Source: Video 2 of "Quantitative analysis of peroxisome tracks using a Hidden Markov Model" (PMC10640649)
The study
The authors film peroxisomes in living human HEK 293 cells, track them individually, and compare how they move in untreated cells, nocodazole-treated cells and cells lacking the peroxisomal membrane protein PEX14.

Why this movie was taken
It is one of three example movies, apparently one per condition. From the file order (the text calls the videos S6 to S8, with S6 untreated and S8 PEX14 knockout) it is most likely the nocodazole condition (10 µM, added 1 h before imaging), but no label confirms this. Nocodazole interferes with microtubule polymerisation. The bright spots are peroxisomes labelled with eGFP-PEX26, a peroxisomal membrane protein, in a single greyscale panel. Imaging was two-dimensional spinning-disc fluorescence with a 63x objective, originally 10 frames per second for 5 min. The file has 2985 frames but only about 498 distinct ones, so the real interval between distinct images is uncertain. No clock or scale bar is given.

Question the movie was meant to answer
How do individual peroxisomes move in this cell, and does the way they move change over time?

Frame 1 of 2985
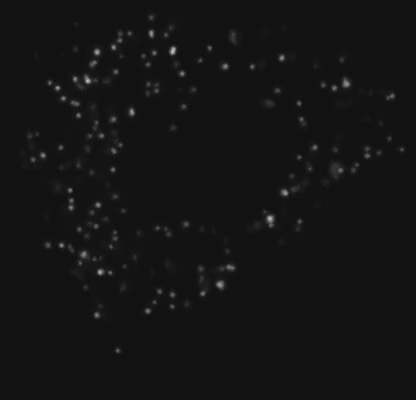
This is a living HEK 293 cell, and the puncta are its peroxisomes, which oxidise very-long-chain fatty acids and break down hydrogen peroxide. They are marked by eGFP-PEX26, a tail-anchored membrane protein that normally holds the PEX1-PEX6 ATPase at the peroxisome so the import receptor PEX5 can be recycled. The label reports where the membrane is, not whether import works.

In other mammalian cells, most peroxisomes jiggle within a confined patch of cytoplasm, while a minority make fast, directed runs along microtubules, driven by kinesin or dynein. PEX14, part of the import docking complex, can also bind tubulin. If this is the nocodazole condition, as seems likely, the microtubule tracks should be largely lost, and the test is whether runs disappear and what motion remains.

Here well over a hundred separate peroxisomes surround a large organelle-free region, probably the nucleus, and they are most crowded in the cytoplasm on one side of it. Most are single, compact spots, with some pairs, short rows and brighter bodies that may be touching or unresolved neighbours. Fainter, blurred ones probably lie outside the focal plane. They are not collapsed into one cluster, but rows alone do not prove intact microtubules, and one frame cannot reveal motion.

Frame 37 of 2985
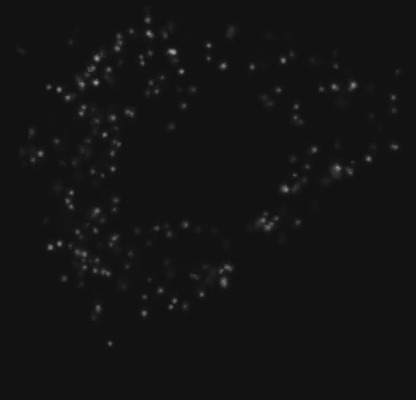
Over this short interval the peroxisomes mostly jostle in place, as expected for organelles held loosely in crowded cytoplasm and nudged by thermal and cytoskeletal forces. Most keep the same neighbours, and those beside the nucleus barely move. I can follow no clear long, fast run, which fits lost microtubule tracks but does not establish it, since runs are also uncommon in untreated cells.

Some movement is more persistent. The isolated peroxisome outside the main group creeps toward the cell body, covering about two spot-widths. Others near the cell edges shift in differing directions, so whole-cell drift cannot explain everything. Slow cytoplasmic flow, actin-driven edge movement or a pull through contacts with other organelles are possible causes.

Several bright bodies now resolve into separate peroxisomes: one near the nucleus becomes a pair, and another across the nucleus opens into a small group. This supports the earlier reading of unresolved neighbours; loosening contacts or tumbling of the group explain it more simply than fission.

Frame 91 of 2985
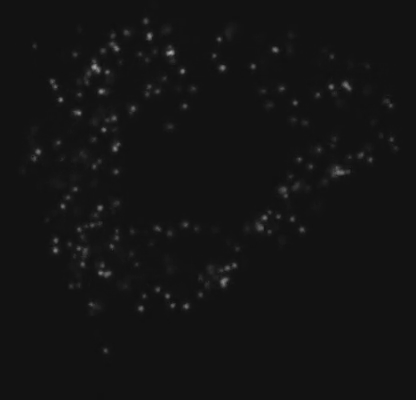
The peroxisomes still mostly wander within small territories, and the movement that looked directed now looks less so. The isolated peroxisome that crept toward the cell body steps back outward by about one spot-width early in the interval, then stays near there. A motor run would usually hold its direction, whereas loose tethering or back-and-forth cytoplasmic forces would allow this reversal.

One peroxisome between the nucleus and the cell edge does drift steadily outward, about two spot-widths, too slowly and too short to count as a clear run. Peroxisomes against the nucleus hardly move, so local confinement differs across the cell.

At the outer cytoplasm, two peroxisomes close up, become unresolvable, then separate along a different axis. This is probably a brief contact or overlap in projection, not fusion and fission. The mixture fits nocodazole treatment, but residual microtubules and actin cannot be excluded.

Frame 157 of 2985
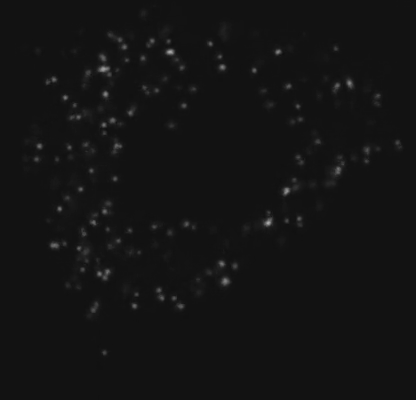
The peroxisomes keep rearranging within local neighbourhoods, and the clearest changes are in how they group. Beside the nucleus, several that were spread out close up stepwise into one bright body, while in the outer cytoplasm on the other side a bright body opens into two that stay adjacent. With both happening at once, contacts probably form and loosen reversibly; overlap in depth could look similar.

Near the cell edge, one pair repeatedly changes its axis, sometimes becoming unresolvable, yet stays together, as if loosely tethered. Another pair shifts inward together by nearly two spot-widths, while peroxisomes at the nearby cell tip move slightly outward. Slow local flow or actin forces could carry neighbours together; weak motor pulling on residual microtubules is not ruled out.

Most peroxisomes against the nucleus stay put, though one slides about one spot-width along it and stops. I still see no clear long run, and no overall change in motion.

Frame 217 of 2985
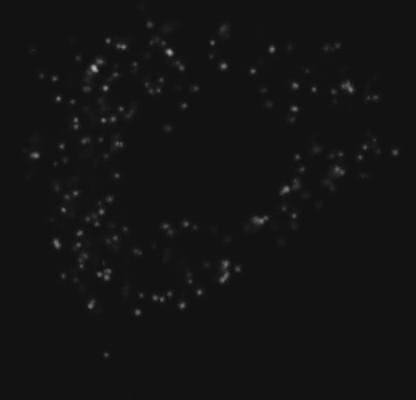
The peroxisomes keep exploring small territories, and several neighbours now change their spacing or orientation without separating. In the crowded outer cytoplasm, one pair gradually turns its axis by about a right angle while staying together, so the two are probably tethered or confined in the same pocket. A nearby group of three barely rearranges. Independent diffusion could keep a pair close for a while, but would less readily give such an ordered turn.

At the cell edge, two peroxisomes a little over two spot-widths apart approach mainly in the second half of the interval and end as one elongated body, probably touching or overlapping in projection. Beside the nucleus the reverse happens: a blurred body releases a compact peroxisome that moves outward about two spot-widths. Another at the upper periphery drifts inward by a similar distance while sharpening, so part of its movement is probably in depth.

Several peroxisomes against the nucleus hold position. None makes a clear long run, and the overall mode of motion has not visibly changed.

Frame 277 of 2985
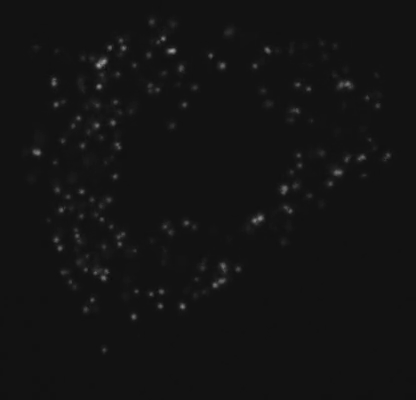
The peroxisomes remain locally confined, but their associations keep forming and loosening. At the cell edge, two elongated bodies each open into two peroxisomes, one early and one later. A third, farther along the edge, opens midway and closes again by the end. Meanwhile two peroxisomes in the upper outer cytoplasm draw together stepwise from about two spot-widths and end stacked across their original axis. Such reversals favour loose contact or overlap in depth over membrane fusion and fission.

In the crowded outer cytoplasm, a pair, probably the one that turned earlier, swings from lengthwise to nearly crosswise, then partly back, and its gap widens. The tether I suggested now looks weaker; a shared cytoplasmic pocket fits as well.

The isolated peroxisome creeps back toward the cell body by less than a spot-width, consistent with bounded wandering. Several beside the nucleus hold still. I see no clear long run, which fits disrupted microtubules without proving it.

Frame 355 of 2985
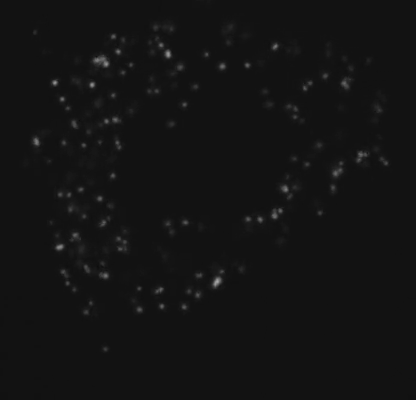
The peroxisomes keep trading neighbours over short distances, so confinement is local but not permanent. On the side of the nucleus away from the crowded cytoplasm, one leaves a bright row midway and moves inward about two spot-widths, slowing before a last step. Another separates from a body beside the nucleus and creeps along it to approach the next group. Slow flow, actin forces or brief pulling on residual microtubules could explain such moves; neither makes a clear long run.

Near the opposite cell edge, one pair opens midway, then closes again having turned from crosswise to lengthwise while shifting along the edge, and two nearby pairs also reorient. Repeated closeness fits loose tethering or a shared pocket. Elsewhere at the periphery, several form an arc, then gather into two groups, so this row alone is weak evidence for a lasting track.

The isolated peroxisome and several beside the nucleus hardly move, and the overall mode of motion is unchanged.

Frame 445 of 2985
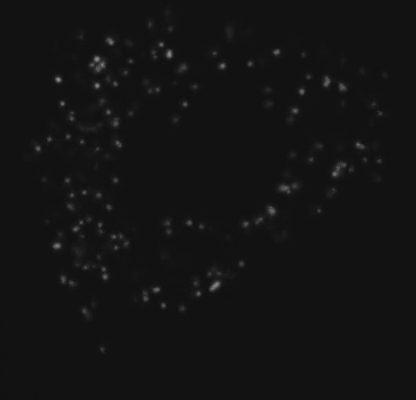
Most peroxisomes still wander locally, and two lines that could suggest fast travel are better read as neighbours falling into line. In the crowded outer cytoplasm, several dim peroxisomes settle into a shallow arc four to five spot-widths long late in the interval. They stay distinct and nearly in place over several successive images, whereas one travelling organelle would change position along the arc.

Midway, two groups near the opposite cell edge extend members toward each other and briefly form a straight row of resolved peroxisomes. The group nearer the nucleus later looks larger, so one or two may have crossed over by short steps; a local push or contacts could do this without a motor run.

Contacts remain reversible. The bright cluster in the upper outer cytoplasm turns from crosswise to lengthwise, then opens into a ring of separate peroxisomes that stay together, favouring tethering or a shared pocket. A body along the lower edge opens and recloses, while two on the far side meet midway and part. Several beside the nucleus hardly move.

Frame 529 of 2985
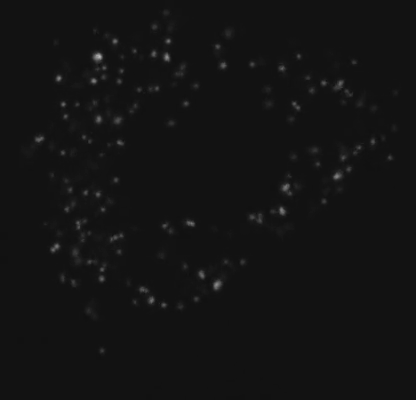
The peroxisomes still rearrange mainly with near neighbours, and the bright group in the upper outer cytoplasm shows how reversible this is. Its ring draws into a compact body early on, with dimmer members trailing beside it. It later opens into an arch and compacts again, so these peroxisomes probably share a tether or pocket, though tumbling in depth would contribute.

The dim arc from the last note loosens over several images into two or three patches, as expected when a temporary alignment of neighbours breaks up. Elsewhere in the crowded cytoplasm, one peroxisome moves steadily and almost straight for four to five spot-widths along the cell's long side, then stops. A slow pull on a residual microtubule or by actin could do this, but among so many wandering organelles a straight excursion of this size can also arise by chance.

Between there and the nucleus, two peroxisomes about two spot-widths apart approach midway, reopen slightly and end as one body, consistent with renewed contact. Along the far edge, grouped peroxisomes spread into a loose row toward the cell tip. The isolated peroxisome and several beside the nucleus hardly move.

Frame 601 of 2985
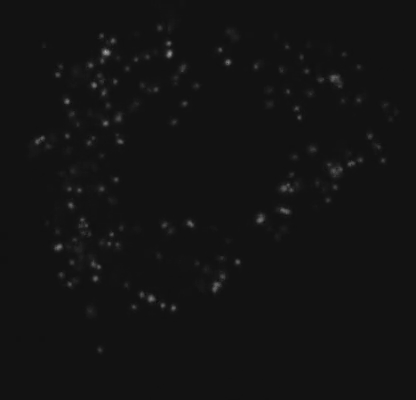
The peroxisomes keep opening and closing local groups, with no overall shift to sustained transport. The bright group in the upper outer cytoplasm opens again into a short chain, then recompacts slightly more than one spot-width nearer the nucleus. Gathering again after dispersing strengthens the case for a shared tether or pocket. A pair at the adjacent cell edge separates midway and recloses. A trio below the nucleus instead closes early into one body that persists, so some contacts last longer.

A peroxisome at the upper edge looks single until midway, then resolves into two. Without visible elongation beforehand, an unresolved neighbour seems likelier than fission. Along the lower edge, one peroxisome fades gradually in place, probably leaving focus, while another separates from the bright body about three spot-widths away. Both are visible together for several images, so one did not jump to become the other.

The isolated peroxisome and several bordering the nucleus stay almost fixed, which still fits disrupted microtubules without proving it.

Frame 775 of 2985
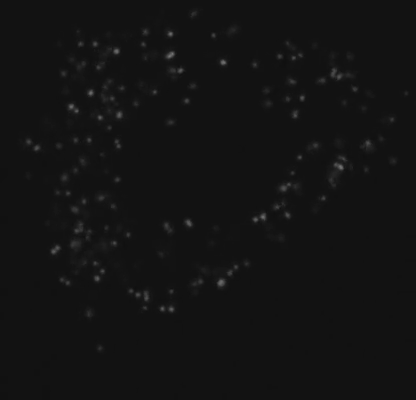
The peroxisomes continue local, reversible exchange of neighbours. In the crowded outer cytoplasm, one pair at the cell edge swings through roughly a right angle while its gap widens midway, then narrows. Farther in, two peroxisomes drift apart until midway, then approach and finish nearly touching. Staying near each other despite changing distance suggests a flexible tether or shared pocket, though chance encounters are possible in such a crowd.

On the opposite side of the nucleus, a bright body opens into two, closes midway and reopens, again favouring contact or overlap over repeated fusion and fission. Below the nucleus, another body stays compact through most of the interval, so associations differ in lifetime.

The isolated peroxisome shifts about one and a half spot-widths early on, partly toward the cell body, holds there for most of the interval, then steps partly back, as a loosely held organelle would. A short row of dim peroxisomes near the upper cell edge lasts briefly; temporary alignment explains it without a motor run. Several peroxisomes bordering the nucleus remain nearly fixed. I see no clear long run, so the overall mode of motion has not visibly changed.

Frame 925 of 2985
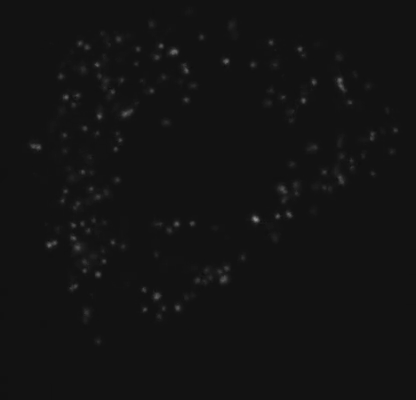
The peroxisomes still move mainly within local territories, but their associations now end differently. Beside the nucleus, one bright body opens and closes several times and finishes closed, which favours intermittent contact within a shared tether or pocket over repeated fusion and fission. Below the nucleus, another body, probably the one that stayed compact last time, opens early and its two members keep separating, ending over two spot-widths apart. This contact was therefore long-lived but not permanent; fission is possible, though unresolved neighbours remain simpler.

At the outer edge of the crowded cytoplasm, a pair swings from oblique to nearly lengthwise, then ends crosswise and closed up. On the far side, one peroxisome shifts inward about one spot-width midway and then holds, while the isolated one creeps toward the cell body by a similar distance.

Several along the nucleus hardly move. I see no clear long run, so short-range motion persists without a visible change in mode.

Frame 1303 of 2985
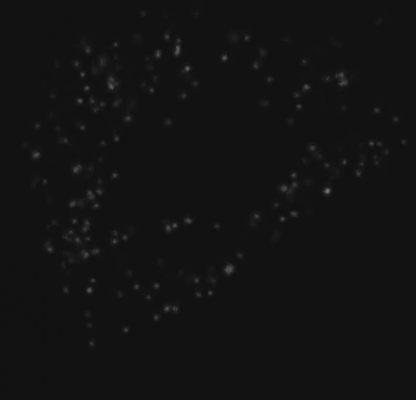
Over this longer interval the peroxisomes remain mostly in local territories, but slow displacement can accumulate. One at the lower cell edge moves outward by about three spot-widths, mainly from the middle onward. That halting course suits wandering, local flow or actin forces better than a clear motor run.

Between the crowded cytoplasm and the isolated peroxisome, a blurred body resolves into two, and with others they form a file that ends at the isolated one. This file lasts, so these organelles probably lie in a narrow tapering part of the cell that leaves little room sideways. The isolated peroxisome also wanders sideways by two or more spot-widths and partly returns.

In the crowded cytoplasm, several peroxisomes line up midway in a hooked arc, which breaks up as a bright body gathers along it. Its members stay resolved over many images, so this is an alignment of neighbours. A beaded row near the cell tip is soon sparser.

Beside the nucleus, a small group closes early, then leaves two peroxisomes about two spot-widths apart, while the outer-edge pair turns repeatedly without parting. Across the nucleus, a dim peroxisome sharpens and brightens late, probably by entering focus. Several bordering the nucleus hardly move.

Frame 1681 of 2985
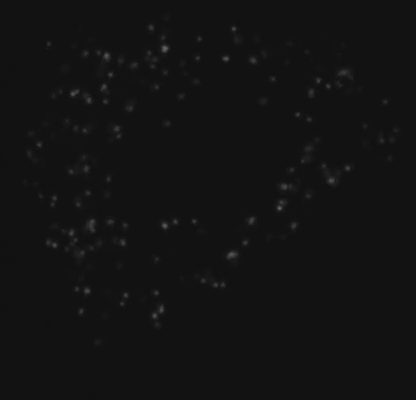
The peroxisomes remain mostly local, but along the lower cell edge neighbours now shift together. A bright body and the peroxisome just inside it both move toward the nucleus by about three spot-widths, mainly in the first half, then hold. Shared direction and timing could come from local flow or an actin-driven edge movement, though two neighbours can also agree by chance. The next peroxisome along the nucleus does not follow, so this is not whole-cell drift.

Farther along that edge, a lone peroxisome makes the interval's longest displacement I could follow. It steps about six spot-widths inward and along the edge toward a bright group, reversing slightly on the way, and is no longer clearly separate by midway. It has probably joined the group, too haltingly for a clear motor run. The group later opens into several peroxisomes.

In the crowded outer cytoplasm, a bright body opens midway into two that stay adjacent, again fitting reversible contact. A short row there disperses, weakening it as evidence for a lasting track. Several peroxisomes bordering the nucleus hardly move, and the overall mode is unchanged.

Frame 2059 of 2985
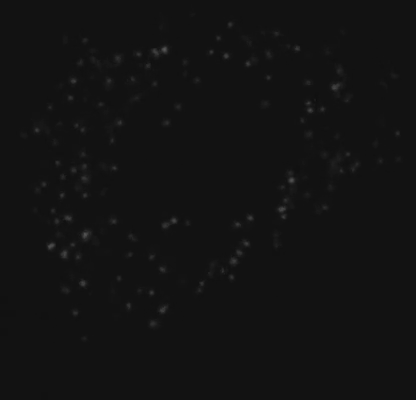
The peroxisomes remain mostly local, and the isolated one wanders again. It holds outside the main group until about midway, then shifts sideways along the cell outline by about three spot-widths, mainly near the end. Its nearest neighbour does not share that late step, so a slackened tether or a local push or pull fits better than drift of the whole region.

At the nearby cell edge, three peroxisomes draw into one body, reopen, close into an elongated body and finish in two groups over two spot-widths apart, so a recurring contact can eventually loosen.

Between the crowded cytoplasm and the nucleus, a dim elongated body lies along the nuclear border from the start. It stretches and loosens repeatedly, and around midway others extend it into a longer row, which later thins. Because it stays in one place, it is probably a group held along the nucleus, or an elongated peroxisome, rather than traffic along a track. A straight row of four across the nucleus is short-lived and could be chance alignment.

Several peroxisomes bordering the nucleus hardly move, and I see no clear long run.

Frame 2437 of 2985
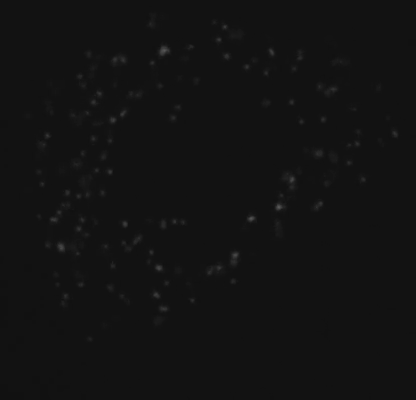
The peroxisomes still move mostly locally, and the most striking change is a slow stretching along the nucleus. Along its upper border, dim peroxisomes string out into a faint straight line, up to about eight spot-widths long. The line persists in place, with gaps opening and closing, over many successive images from about midway, then gathers near its outer end as the interval closes. One member near the nuclear end draws closer to the peroxisome there and brightens, probably by entering focus. An organelle on a motor run would pass along such a line and leave it, so a row of dim neighbours or a thin peroxisomal tubule explains it better. A beaded row toward the cell tip is briefer, with no clear arrival.

Contacts last for different times. Along the lower nuclear border, three peroxisomes in a row gather into one body and stay grouped, whereas a bright body in the crowded cytoplasm disperses early and does not re-form. Under the nucleus, one peroxisome leaves a small row, moves outward and fades, probably out of focus.

Two peroxisomes projected over the nuclear region draw together slowly by about one spot-width. The isolated one swings sideways by about two spot-widths and back. I see no sustained change in mode.

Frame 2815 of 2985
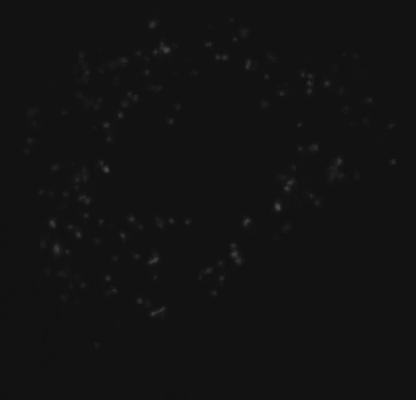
The peroxisomes remain mostly local, and the clearest changes are groups compacting and loosening. Near the lower cell edge, two bodies close up before midway, stay as one for a time, then open into an oblique, elongated body. Beside the nucleus, two others also join by midway and remain grouped, with separate members just discernible at the end. Such varied contact lifetimes fit loose tethering or shared pockets, though overlap in depth contributes.

After midway on the far side, two bodies become joined by a faint streak, together spanning seven or eight spot-widths. It holds its place over several successive images, then parts again into two bodies, which later draw together. The group probably stretched or lined up, or a thin tubule briefly linked its members; a passing peroxisome on a motor run would not stay in place like this.

The isolated peroxisome shifts sideways by three to four spot-widths, then partly returns, so its wandering ranges more widely than that of peroxisomes beside the nucleus. A row under the nucleus largely holds while one gap widens. I see no clear run or lasting change in mode.

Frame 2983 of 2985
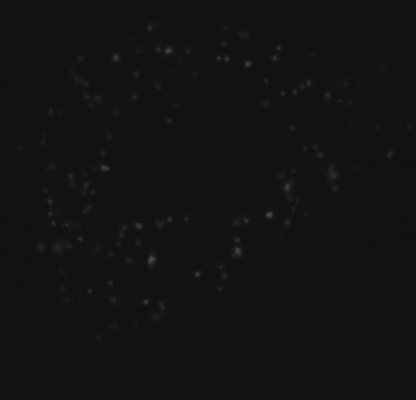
The peroxisomes end the movie as they began, moving mainly within local territories and regrouping with neighbours. Under the nucleus, one body opens into two, recloses and opens again, as expected of intermittent contact. In the adjacent trio, one separates early and keeps its distance while the other two compact. The elongated body at the lower edge holds together at first, then loosens, so contacts again vary in lifetime.

Late on, a bright body beside the nucleus slides along its border by about two spot-widths, showing that peroxisomes there can shift too. The isolated peroxisome holds, then steps one to two spot-widths toward the cell body. On the far side, a lengthwise row rearranges and ends oblique, poor evidence for a fixed track.

I see no clear run or lasting change in mode. Local, reversing motion without clear runs fits nocodazole, but no tubulin marker shows whether microtubules are gone, so the cause cannot be read from this cell alone.

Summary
In mammalian cells generally, short-range movement makes up 85-95% of peroxisome motility (PMC6284566), while a minority run along microtubules on kinesin or dynein. eGFP-PEX26 reports their membranes, not import activity. In this cell, well over a hundred peroxisomes surround the presumed nucleus and kept this distribution from frame 1 to 2983. Most made short, halting moves with slight reversal from step to step. Neighbours repeatedly gathered and separated: one group in the upper outer cytoplasm formed a ring, compacted, opened and regrouped (frames 277-601). Slow displacement accumulated; the isolated peroxisome ended about five spot-widths from its start, partly toward the cell body and partly sideways. Faint arcs and lines (near frames 445, 2300-2400 and 2700) held their places over several images, so they are rows of neighbours or elongated peroxisomes rather than passing organelles. Brightness above background fell to about a third, probably by bleaching, and detectable peroxisomes by about a quarter, which need not mean loss. If microtubules were removed, thermal motion, actin and organelle contacts could explain most of this. Frame numbers are given because the true interval is uncertain; the original recording lasted 5 min.

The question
The movie answers this well for the mode of motion and less well for its cause. Tracked peroxisomes spread more slowly than free diffusion would predict (mean squared displacement rises as about the 0.8 power of time), and the same measure is nearly identical in the first, middle and last thirds, so the mode did not change. Straight excursions of three to five spot-widths occur (for example frames 461-501) but are no commoner than chance reordering of the same steps would give. No fast directed run could be verified here. The same search in Supplementary Video 1, apparently the untreated cell, finds several clear ones, although its slower motion also has an exponent near 0.8 and it has about twice as many visible peroxisomes. This fits loss of microtubule runs with local wandering left intact. It is one cell per condition, dim or very fast runs could be missed, and neither condition is labelled in the files.

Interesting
1. Peroxisomes beside the nucleus move less than those farther out: over about 80 frames their mean squared displacement is roughly 40% of that elsewhere, with similar brightness, and one over the nucleus stays within about two spot-widths (frames 91-1951). They may be held by contacts with ER or another organelle, or sit in stiffer cytoplasm. I am fairly sure of the difference, unsure of the cause. In human fibroblasts, silencing the ER tether ACBD5 increases peroxisome movement (PMC5294785). Test: compare local diffusion with ER co-imaging and after depleting the ACBD5-VAPB tether.

2. A dim elongated body or row recurs along the upper nuclear border (frames 1681-2406), stretching and gathering without leaving. Its members may share a tether, lie in a narrow channel, or belong to a thin tubule. I am fairly sure it recurs there, unsure of what it is. A far-side group also recurs but is loose at frames 1301 and 2437, so its membership is doubtful. Test: volumetric imaging with lipid-droplet, ER and mitochondrial markers.

3. Neighbours at the lower cell edge move inward together by about three spot-widths (frames 1303-1476), suggesting local flow or actin force. Low confidence: across the cell, neighbours' displacements are only weakly correlated and the correlation vanishes beyond about four spot-widths, so broad flow is unlikely. Test: measure correlated motion with an actin marker, before and after latrunculin.

